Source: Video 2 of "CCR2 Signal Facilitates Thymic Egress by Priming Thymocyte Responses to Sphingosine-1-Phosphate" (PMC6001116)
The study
The authors compare wild-type and Ccr2 knockout mice to ask whether CCR2, the receptor for the chemokine CCL2, has a role in how mature T cells move and leave the thymus. They film sorted cells in thymic slices and on coated dishes, with or without CCL2 and the lipid attractant sphingosine-1-phosphate (S1P).

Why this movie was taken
It is the condition without any chemokine in a set of four two-dimensional migration movies. Sorted CD4 single-positive SP4 thymocytes (CD69-negative, Qa-2-positive, the most mature subset) of both genotypes lie together on a fibronectin-coated glass-bottom dish. Red cells are CCR2+/+ and green cells are CCR2-/-; the colours are whole-cell dyes (TAMRA red, CFSE green) that only mark genotype and do not report activity. Single panel, confocal time-lapse, one frame about every 20 s for about 20 min, with a clock printed at top right. No scale bar is given.

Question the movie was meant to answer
How do red and green cells behave on fibronectin when no chemokine is added, in terms of speed, direction and displacement, and do the two genotypes differ?

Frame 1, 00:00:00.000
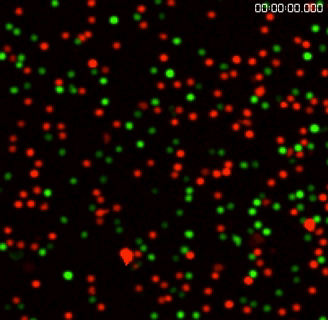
These are the most mature CD4 single-positive thymocytes, at the stage when T cells prepare to leave the thymus. Wild-type (TAMRA-labelled) and Ccr2 knockout (CFSE-labelled) cells share one fibronectin-coated dish, so both experience the same substrate and medium. To crawl, such a cell must break symmetry: actin polymerisation pushes out a leading edge, integrins such as α4β1 and α5β1 can grip fibronectin, and myosin contraction pulls the rear forward. In other work, chemokine receptors acting through Gαi bias or boost this machinery, and S1P receptor 1 draws mature thymocytes toward blood. With neither CCL2 nor S1P added, the movie probes basal motility, and whether CCR2 affects it without added ligand.

At time zero most cells of both genotypes are compact and round, scattered singly or in small contacts and thoroughly intermixed, with no sorting by genotype. That suggests resting, weakly spread cells, though fine protrusions would be missed at this resolution. A few are elongated, including one knockout cell in the close-up, possibly polarised or simply two touching cells. The two oversized wild-type-labelled bodies are probably clumps or damaged cells. Dim cells likely differ in dye load or focal height. One frame cannot show speed or direction.

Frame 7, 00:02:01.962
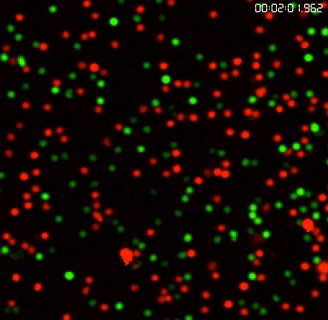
Without chemokine, most cells of both genotypes are jostling in place rather than crawling. Over two minutes they typically shift by less than half a cell diameter, often doubling back, and they stay round with no visible front or rear. A lymphocyte-sized sphere resting loosely on a surface could move this far by thermal motion alone, so weak integrin grip on fibronectin, with little polarised actin, probably explains much of it. Neighbours scatter differently, but beneath the scatter both genotypes share a drift of roughly a fifth of a diameter in the same direction, so weak flow or tilt probably also carries loose cells. Neither genotype is clearly faster.

One elongated wild-type cell behaves differently: it changes shape and orientation while travelling about one and a half diameters in a nearly straight line, then stops beside a neighbour. That is further than jostling should carry it, so a brief polarised step is possible.

Three knockout cells also become a touching string as a separate one reaches a pair, a chance encounter that holds.

Meanwhile cells of both genotypes are still landing, appearing as blurred discs that sharpen in place. A large wild-type-labelled body, probably a clump, also arrives at the edge.

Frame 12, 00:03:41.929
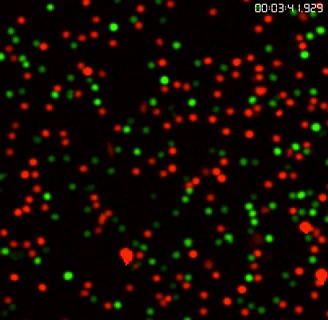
Most cells of both genotypes still jitter without getting anywhere: over 100 seconds they stay round and shift by about a cell diameter or less, with neighbours going different ways. The string of three knockout cells stays together while it rearranges, so some contacts outlast the jostling, perhaps through weak adhesion.

Against this background, a few dim wild-type cells do change shape. One, blurred at first, stretches into a narrow body, swings its long axis and stays elongated while shifting about one diameter. Another lengthens in place, and a third elongates briefly, then rounds up. Changes like these suggest intermittent actin-driven polarisation without steady traction, although tumbling or defocus could contribute. A couple of faint knockout cells also look stretched, so this is not evidence of a CCR2 effect.

A wild-type cell also appears beside a knockout pair, overlaps one of them, then sits between its neighbours. It probably settled from above; the brief dye overlap reflects stacking, not fusion or dye transfer.

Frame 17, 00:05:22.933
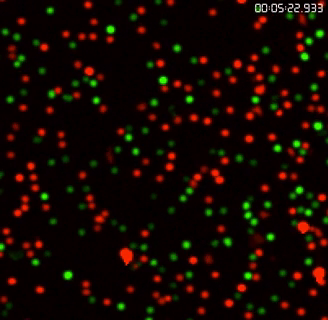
Five minutes in, neither genotype shows persistent migration. Most cells remain round and end within about one diameter of where they were, without a stable front or rear, so basal polarity still seems too weak or brief to give traction on fibronectin.

The shape-changing wild-type cells support this. One narrow, dim cell has shortened back to a rounder body almost in place. Another, beside a knockout group, stays elongated and swings its long axis without leaving. A third remains stretched and creeps only about a diameter. Contractile shape change is probably uncoupled from grip here, although tumbling of loose cells could look similar.

The knockout trio bends but holds together, so these contacts outlast the jostling.

The slight common drift continues beneath the scatter: somewhat more cells of both genotypes shift the same way, by a mean of roughly an eighth of a diameter, while a few bodies, including one large clump, stay fixed. The fixed clump rules out movement of the whole field, so weak convection or tilt more likely carries loose cells, adding displacement that is not migration.

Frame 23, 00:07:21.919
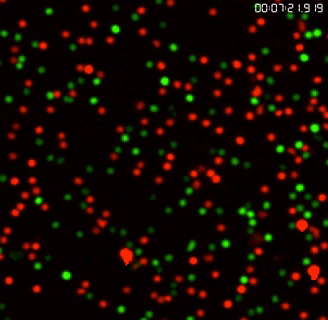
Seven minutes in, neither genotype migrates persistently: most cells still end within about a diameter of where they began. The shared bias in direction continues in both genotypes, and one round wild-type cell moves about a diameter steadily that way without forming a visible front. Such movement could be slow crawling, but passive drift is as likely. Because some neighbours barely move or go the other way, any flow is weak or some cells are better attached.

Shape change appears reversible. The narrow, dim wild-type cell rounds up almost in place, while another beside a round neighbour rounds up, then stretches again along a different axis. Brief actin polarity followed by cortical recoil could explain this, as could tumbling or refocusing.

A bright knockout cell also elongates over the last 40 seconds, so shape change does not seem to require CCR2, although an overlapping pair cannot be excluded. The knockout trio bends further but stays connected.

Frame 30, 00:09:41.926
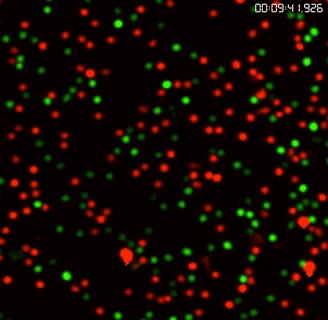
Nearly ten minutes in, cells of both genotypes still diffuse around their starting points. Over 140 seconds most round cells end about a third of a diameter away, in scattered directions, without a visible front. A loosely resting sphere could wander that far by thermal motion, so no traction need be invoked. The shared drift persists, though its mean is only about a tenth of a diameter or slightly more and its direction has turned somewhat, as weak convection could. One large clump, presumably not motile, also shifts, showing that passive displacement still occurs.

The clearest active candidate is a narrow wild-type cell, the one that travelled in the first two minutes. It lengthens and swings from upright to sideways, back to diagonal, and again nearly sideways, while moving only about two-thirds of a diameter. Cortical actin and myosin may be reshaping it without grip, though a tumbling cell could look similar. The elongated knockout cell shortens, looks almost round for about a minute, then becomes oval along a different axis, so reversible shape change is not confined to wild type.

Two wild-type cells drift together and stay touching, while the knockout trio loosens slightly, suggesting weak, chance contacts.

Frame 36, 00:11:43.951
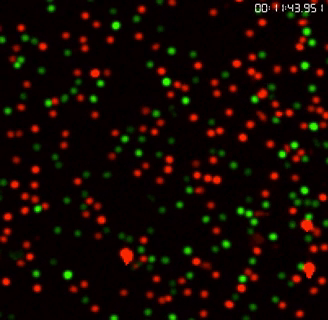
Nearly twelve minutes in, cells of both genotypes still jitter without migrating: round cells mostly end within a diameter of where they were, in mixed directions.

The narrow wild-type cell I called the clearest active candidate now looks less convincing. It turns from sideways to diagonal, appears round for roughly a minute, then looks narrow again, first sideways and then diagonal, all nearly in place. A flattened or elongated cell seen alternately end-on and side-on would look like this, and Brownian rotation of a loose, lymphocyte-sized body takes about a minute. Repeated actin-driven polarisation and recoil remains possible, but it yields no travel.

Other dim, narrow wild-type cells also reorient: one turns from upright to sideways, and another, beside the knockout trio, becomes a thin sideways body. These may be misshapen or unhealthy cells. The stretched knockout cell becomes round, so apparent shape change remains present in both genotypes. The knockout trio stays together.

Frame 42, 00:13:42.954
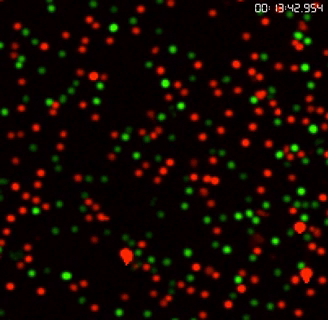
Fourteen minutes in, cells of both genotypes still lack productive migration. Most remain round and end about half a diameter or slightly more from where they were, in mixed directions. That is about what thermal motion allows a loose lymphocyte-sized sphere in two minutes. One large clump beside the knockout cells shifts about a cell diameter while another stays fixed, so displacement here depends partly on attachment and passive movement.

The narrow wild-type cell swings from diagonal through upright to sideways, then looks round, nearly in place. This repeats its earlier cycle and favours tumbling of a misshapen cell, although intermittent actin remodelling remains possible. More interesting is a bright, previously round wild-type cell that gains a tapered extension lasting over a minute. The extension turns sideways, but the body barely advances: a protrusion without traction, or a small attached fragment.

One touching wild-type pair separates and the knockout trio loosens, so contacts remain weak.

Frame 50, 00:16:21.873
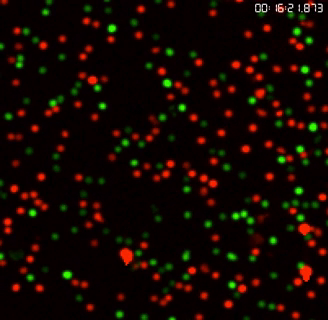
Two bright knockout cells that had looked round for several minutes lengthen by about a minute into this interval. Neither is new to this: one is the elongated cell of the first frame, and the other stretched at about seven minutes and again around ten. One now stays stretched; the other swings its long axis, looks rounder, then lengthens again. Each cell's total dye signal changes little as its peak dims, so no extra neighbour is joining it: either the same body is changing shape, or a permanent pair is tipping from end-on to side-on. Both carry nearly twice the typical knockout signal, which fits a pair, although dye load varies. Brief actin-driven polarity remains possible, and losing CCR2 does not seem to prevent elongation.

Neither gains much ground: one ends about a diameter away, the other about half. The wild-type cell with the tapered extension appears round for much of the interval, then tapered again at a different angle, which weakens my protrusion reading and favours a rotating attached fragment or misshapen cell.

Elsewhere, both genotypes still jitter, mostly within about a diameter and in mixed directions. One large clump also shifts while the others barely move, so some displacement is probably passive. The knockout trio remains together.

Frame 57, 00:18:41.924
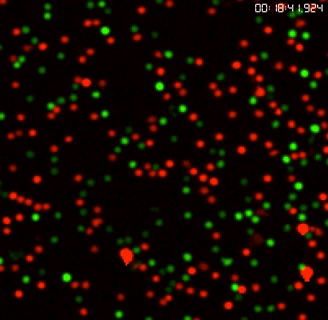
Late in the movie, cells of both genotypes still lack directed, productive migration. Most remain round and end within about a diameter of where they were, in mixed directions. The farther-shifting cells include both wild type and knockout, and the typical shift in this interval, about 0.3 diameters, is the same in both, so CCR2 confers no detectable basal advantage here.

The two knockout cells that lengthened again now look no more convincing as polarising cells. One stays irregularly stretched for most of the interval, then rounds up nearly in place. The other turns, looks rounder, then ends with a two-lobed outline. Two adhering or overlapping cells turning in and out of view could explain that, though a brief actin-driven bulge remains possible.

Another narrow wild-type cell, beside a knockout cell, swings from one diagonal through sideways towards the other, shifting about a diameter. The wild-type cell with the tapered extension turns upright, looks rounder, then stretches sideways. Both again fit tumbling bodies. The knockout trio shifts together and stays connected, so weak contacts persist without traction.

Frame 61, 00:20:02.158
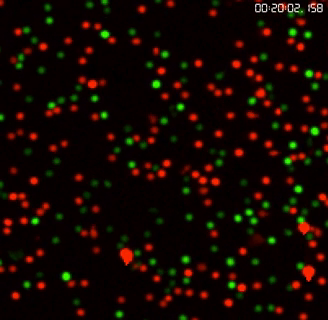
In the last 80 seconds, both genotypes remain essentially non-migratory: most cells stay round and end within a diameter of where they were. Weakly held cells jostled thermally, with a small shared drift, would do this without productive integrin traction on fibronectin.

One exception is the wild-type cell with the tapered extension. It swings its long axis and moves steadily for more than a diameter in one direction, with a dim tail trailing behind. Jostling rarely gives so straight a run, so this is a leading candidate for a brief polarised step, with a uropod-like rear, though an attached fragment or doublet being carried could look similar. The narrow wild-type cell of the first two minutes also shifts about a diameter away from a dim tail, more irregularly. The two-lobed knockout cell stretches once more, then becomes round, as either a pair or a retracting bulge would. The knockout trio holds together, whereas a wild-type string rearranges.

Over twenty minutes, tracked cells of both genotypes wander without persistence, and both shift on average about 1.3 to 1.4 diameters in the same direction. CCR2 therefore gives no detectable basal advantage in this dish. Without chemokine, this movie cannot show whether these cells could respond to CCL2.

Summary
Mature SP4 thymocytes need polarised actin, integrin grip and myosin contraction to crawl. On fibronectin without chemokine, these cells rarely show signs of combining them. In other work, resting T cells bind integrin ligands with low affinity until chemokine stimulation [PMC3631140]. Both genotypes are mostly round at 00:00 and still at 20:02, and typically shift about a third of a diameter in two minutes. Tracked movement is a random walk without persistence, within what thermal jostling of loosely held cells could give if they are 6–7 µm wide.

A weak drift, present in every interval, adds to this. Both genotypes end on average 1.3–1.4 diameters away in the same direction, while a few cells and the largest clump barely move, so it is not movement of the whole field. Weak flow or tilt acting on loose cells is the likeliest cause.

A few cells change outline repeatedly. Two bright knockout cells do so, one from the first frame and again after 14 minutes, the other from about seven minutes. Most such cells rotate or round up nearly in place, so tumbling or doublets compete with polarisation. Two wild-type cells are exceptions: one travels about one and a half diameters in the first two minutes, and one moves steadily away from a dim tail in the last 80 seconds.

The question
Answered for this dish, by tracking. Without chemokine, neither genotype migrates persistently. Speed is the same: the median path is about 0.16 diameters per 20 seconds in each. Direction is the same: random steps on one shared drift. Net displacement over 20 minutes has a median of 1.7 diameters in wild type and 1.9 in knockout (129 and 103 cells followed throughout; p about 0.2), ranging from almost none to about five diameters.

So I find no CCR2-dependent difference in basal speed, direction or displacement, although one field without a scale or replicates could hide a small one. This control cannot show responsiveness to CCL2 or S1P. In the companion dishes both genotypes travel further, also largely in one shared direction and mostly as round cells, so drift must be subtracted before comparing conditions.

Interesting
1. Both genotypes contain nearly stationary cells among drifting ones. Individual cells may differ in integrin adhesion, or some may be dead and stuck. I am fairly sure of the difference in movement, but not its cause. Track cells with a viability dye, apply gentle flow, and block α4 or α5 integrins.

2. Narrow or tapered cells repeatedly change outline, usually without travel, but two wild-type cells make short straight runs that random steps should rarely produce. These could be abortive polarisation, or misshapen cells and doublets tumbling and being carried. The two knockout cells keep nearly constant total dye signal, about twice typical, while lengthening, which fits doublets turning. I lean towards tumbling for most and brief polarisation for the two runs, with low to moderate confidence; two cells cannot show a CCR2 effect. Fast three-dimensional imaging with an actin reporter, with and without actin or myosin inhibitors, would separate these.

3. Touching cells stay together somewhat longer than independent wandering predicts: about 65% are still close after four minutes, against about 40% expected. The knockout trio, which forms in the first two minutes, is one case, but wild-type and mixed contacts last similarly, so I see no genotype preference. Weak adhesion, perhaps through LFA-1 and ICAM-1, could hold them, or stuck cells and fluid coupling between neighbours. Confidence is moderate for the excess, low for the cause. Blocking LFA-1 and excluding stuck cells would test it.

